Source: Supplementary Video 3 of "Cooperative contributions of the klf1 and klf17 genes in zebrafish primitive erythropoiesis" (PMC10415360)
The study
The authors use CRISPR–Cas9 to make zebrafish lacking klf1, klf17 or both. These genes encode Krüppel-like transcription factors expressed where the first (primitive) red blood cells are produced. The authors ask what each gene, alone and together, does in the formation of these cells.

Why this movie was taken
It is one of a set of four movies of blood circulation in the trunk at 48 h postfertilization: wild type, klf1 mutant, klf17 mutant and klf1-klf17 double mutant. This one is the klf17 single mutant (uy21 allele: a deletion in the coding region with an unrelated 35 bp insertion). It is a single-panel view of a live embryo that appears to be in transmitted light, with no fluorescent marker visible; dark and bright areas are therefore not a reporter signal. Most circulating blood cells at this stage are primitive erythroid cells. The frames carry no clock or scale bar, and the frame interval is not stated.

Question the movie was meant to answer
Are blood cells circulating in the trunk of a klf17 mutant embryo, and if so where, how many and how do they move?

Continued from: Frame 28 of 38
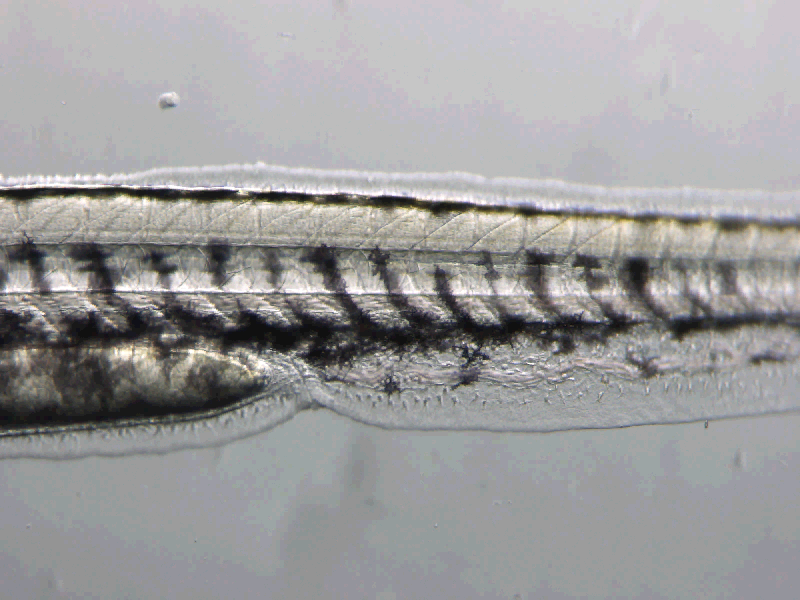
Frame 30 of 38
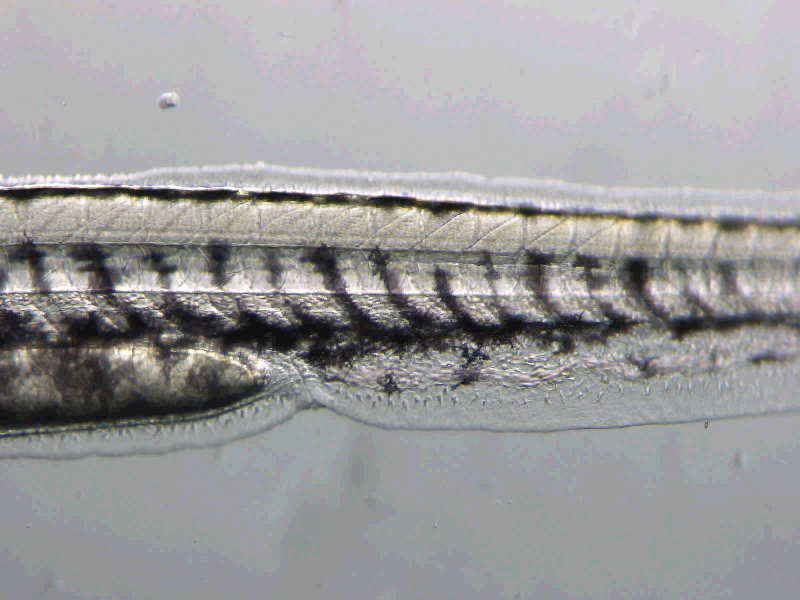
The dorsal aorta enters the slow phase expected around now. Under the notochord, the short, coarse streaks give way to separate grains, which are clear by the current frame. Their tailward advance drops from about a quarter to about a seventh of a muscle block per frame, so the cells resolve singly because they travel less during each exposure. This fourth grainy phase comes about eight frames after the third, so the proposed rhythm has now predicted one slow phase, a stronger test than finding a pattern afterwards.

In the caudal vein, the smooth, faintly tinted streams persist for one frame and then break into shorter, wavy files, while the melanophores and notochord border stay fixed. Venous cells are therefore probably slowing too, just after the first signs of arterial slowing, although they have not yet resolved into the rounded outlines of the last cycle.

The klf17 mutant sustains regular, heart-driven flow through a populated artery and vein, with about ten bright grains per muscle-block length of visible aorta at this slow moment.

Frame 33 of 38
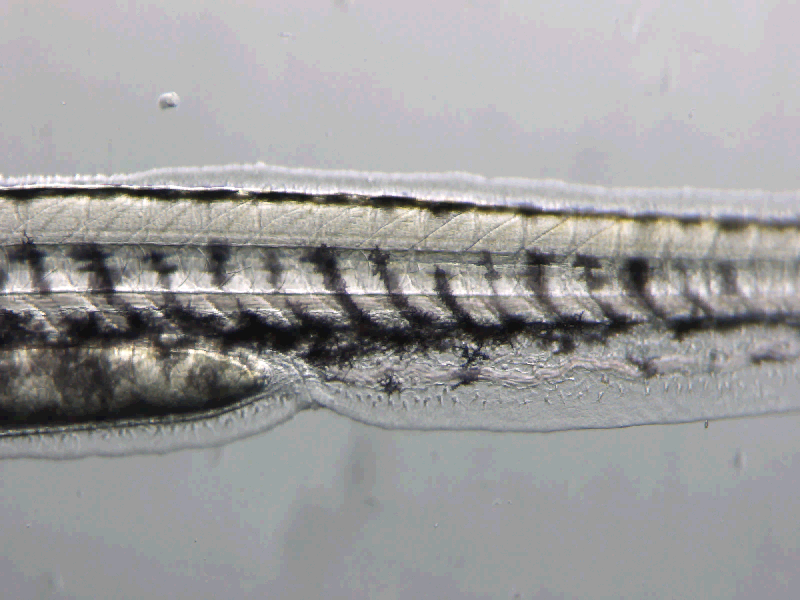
The heart delivers another beat, ending the slow phase that had been predicted. Under the notochord, the dorsal aorta's grains creep tailward by only about a fourteenth of a muscle block into the next frame, already losing some crispness, and then give way to lengthwise streaks that remain. Erythroid cells are suddenly pushed fast enough to smear during each exposure. This abrupt rise after a slower decline suits the push of a contracting ventricle.

The caudal vein changes more gradually. Its wavy files lengthen into distinct parallel strands while the aorta is still grainy, then blend into a smooth, faintly tinted band, with the fin-fold cells beside it unchanged. Venous texture keeps shifting headward even around its slowest moment, so flow there eases between beats and does not stop. In one intersegmental vessel just behind the vent, cells that had nearly stalled climb toward the back again.

Near this age the zebrafish heart beats roughly three times a second at 28 °C (PMC7005164), so about eight frames per cycle would fit an ordinary video rate, although the frame interval is unknown. Pulsed flow without klf17 is now better supported.

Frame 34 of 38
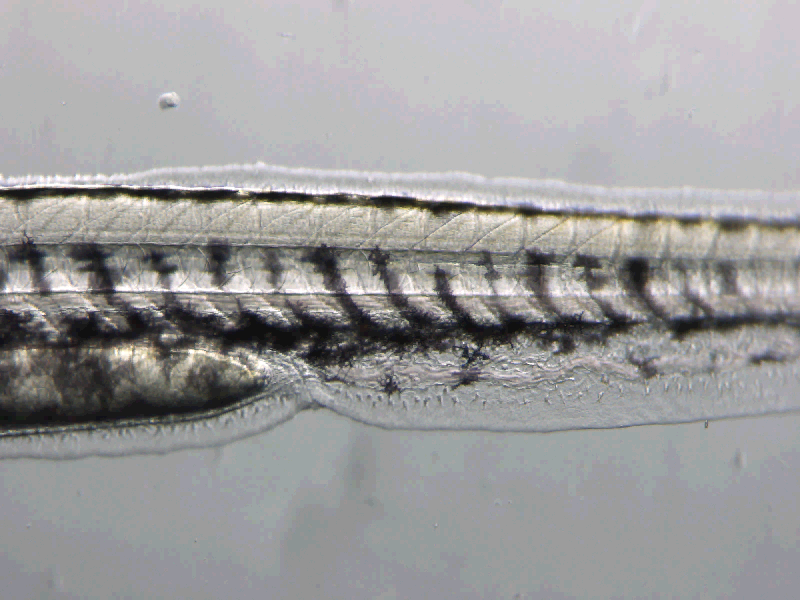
The blood stays in the fast part of the cycle, with no new change of phase. In the caudal vein, the pale streams soften and merge a little further along the same winding channel, most clearly where it curves up toward the tail, while the melanophores and the crisp fin-fold cells beside it hold still. Closely packed erythroid cells still travelling far headward during each exposure would blend like this.

Under the notochord, the lengthwise streaks persist without separate grains, so the dorsal aorta shows no sign of slowing yet. The streaks change position between the two frames and cannot be matched, so they come from fast-moving cells and not from the fixed muscle fibres that also run lengthwise over the vessel. This is compatible with a rhythm of about eight frames, which puts the next slow phase near frame 38, but it does not test it. The venous return still looks well filled without klf17.

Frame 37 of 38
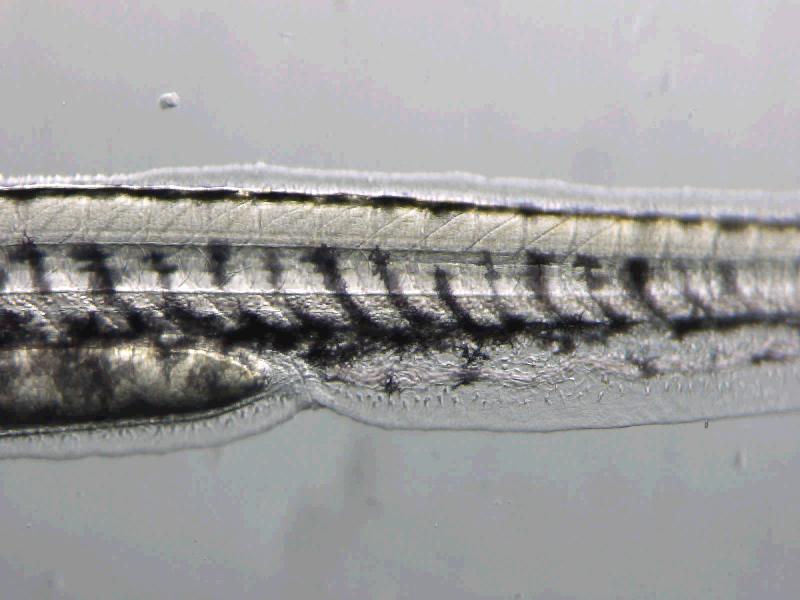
The dorsal aorta enters its fifth slow phase, close to the time the rhythm predicted. Under the notochord, the lengthwise streaks first turn shorter and coarser, then break into closely packed, rounded grains that remain in the current frame. Over the last two steps the grains advance tailward by about a quarter and then an eighth of a muscle block, so these are individual erythroid cells travelling less and less during each exposure. The notochord border and melanophores hold still. The grains appear about seven frames after the fourth phase, so the cycle is probably seven to eight frames, a little shorter than I said.

The caudal vein keeps its smooth, tinted streams at first, then separates into sharper wavy files as the aorta turns grainy, so venous slowing lags a little behind.

Cells also keep moving through the intersegmental vessels, up toward the back in some and down in others, so blood reaches the dorsal side of the trunk and drains again. Without klf17, a well-populated, pulsing circulation remains the best reading.

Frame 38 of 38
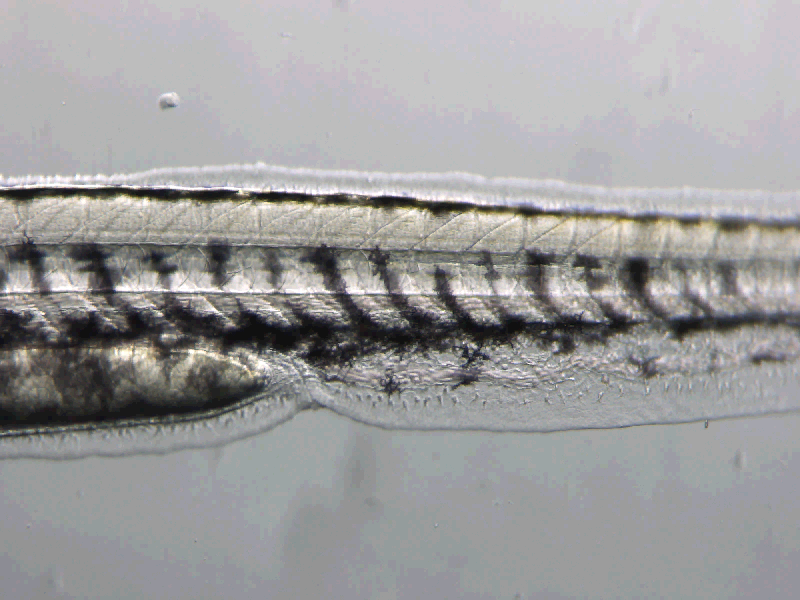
The heart has probably just begun another beat: the dorsal aorta starts to speed up while the caudal vein is still near its slowest. Under the notochord, the rounded grains have crept tailward by only about a tenth of a muscle block but are now drawn out into lengthwise streaks, as expected if the push arrives during this exposure. In the vein, the sharp files break into shorter, darker-edged wavy pieces with some small rounded outlines, so closely packed cells there are probably still losing speed. The two vessels change in opposite ways in one step while the melanophores and fin-fold cells hold still. The vein's lag suits a pulse damped as it crosses the tail vessels and plexus.

The movie therefore supports a well-populated, pulsing circulation without klf17, tailward in the aorta, headward in the caudal vein, and both up and down in the intersegmental vessels. This gene is probably not needed alone to make circulating red cells, in line with earlier klf17 mutants, which made red cells and haemoglobin (PMC6763433). Klf1 may compensate, but showing that needs the double mutant, and cell numbers need comparison with wild type.

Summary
In this klf17 mutant trunk at 48 h, blood runs a full loop: tailward through the dorsal aorta under the notochord, headward through the caudal vein and plexus, and up or down through the intersegmental vessels. Notochord, muscle boundaries and melanophores stay fixed. In the aorta, erythroid cells resolve as grains when slow and smear into streaks when fast. Grains are clearest at about frames 7, 15, 22–23, 30 and 37, and streaks return abruptly by frames 8, 16, 24, 32 and 38. The cycle is about 7.7 frames, which suggests a heartbeat, though real time is unknown. Within each cycle the cells' tailward advance falls from more than half a muscle block per frame (too far to match reliably) to about a fourteenth, then surges.

The caudal vein shifts between wavy files and smooth, tinted streams about one frame later. Its cells keep moving headward even when slowest. Because the aortic grains travel between frames while the fin and water hardly change, video compression does not explain the rhythm.

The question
Largely answered. Blood cells circulate in this klf17 mutant, in the dorsal aorta, the caudal vein behind the vent, and nearly every visible intersegmental vessel, where single cells can be followed. Movement is pulsed in the aorta and steadier in the vein; speed is known only per frame. Exact number is not, because pigment and overlap hide cells, but at slow moments about ten bright grains occupy each muscle-block length of visible aorta. The same count gives about ten in the wild-type and klf1 mutant movies and three or four in the klf1-klf17 double mutant, whose aorta is also more hidden by pigment. With one embryo per genotype this is only a guide, but it suggests that klf17 alone is dispensable for filling the circulation and that klf1 and klf17 can cover for each other. Earlier klf17 mutants likewise made red cells and haemoglobin (PMC6763433).

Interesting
1. The caudal vein follows the aorta by about one frame, an eighth of a cycle, and its speed changes much less. The tail vessels and plexus probably damp the pulse, as strong aortic and weak venous pulsation in other embryos suggests (PMC6294260). Confidence is high for the lag and moderate for the cause; high-speed imaging of gata1:DsRed cells with velocity traces in both vessels would test it.

2. A faint tint follows the venous channel, a little more strongly in its smooth phases. Mutant cells may carry haemoglobin, so maturation could proceed at least partly without klf17. Confidence is low to moderate, since optics could tint the channel; o-dianisidine staining, absorbance imaging and globin expression, compared across genotypes, would test it.

3. Some intersegmental vessels carry cells up and others down, so arterial and venous segments are already working; in one behind the vent, cells stop for several frames and then climb on. A stall may be a cell wedged in a narrow lumen or a balance of pressures. Confidence is high for the directions and low for the cause; kdrl:GFP vessels with gata1:DsRed cells would separate these possibilities.

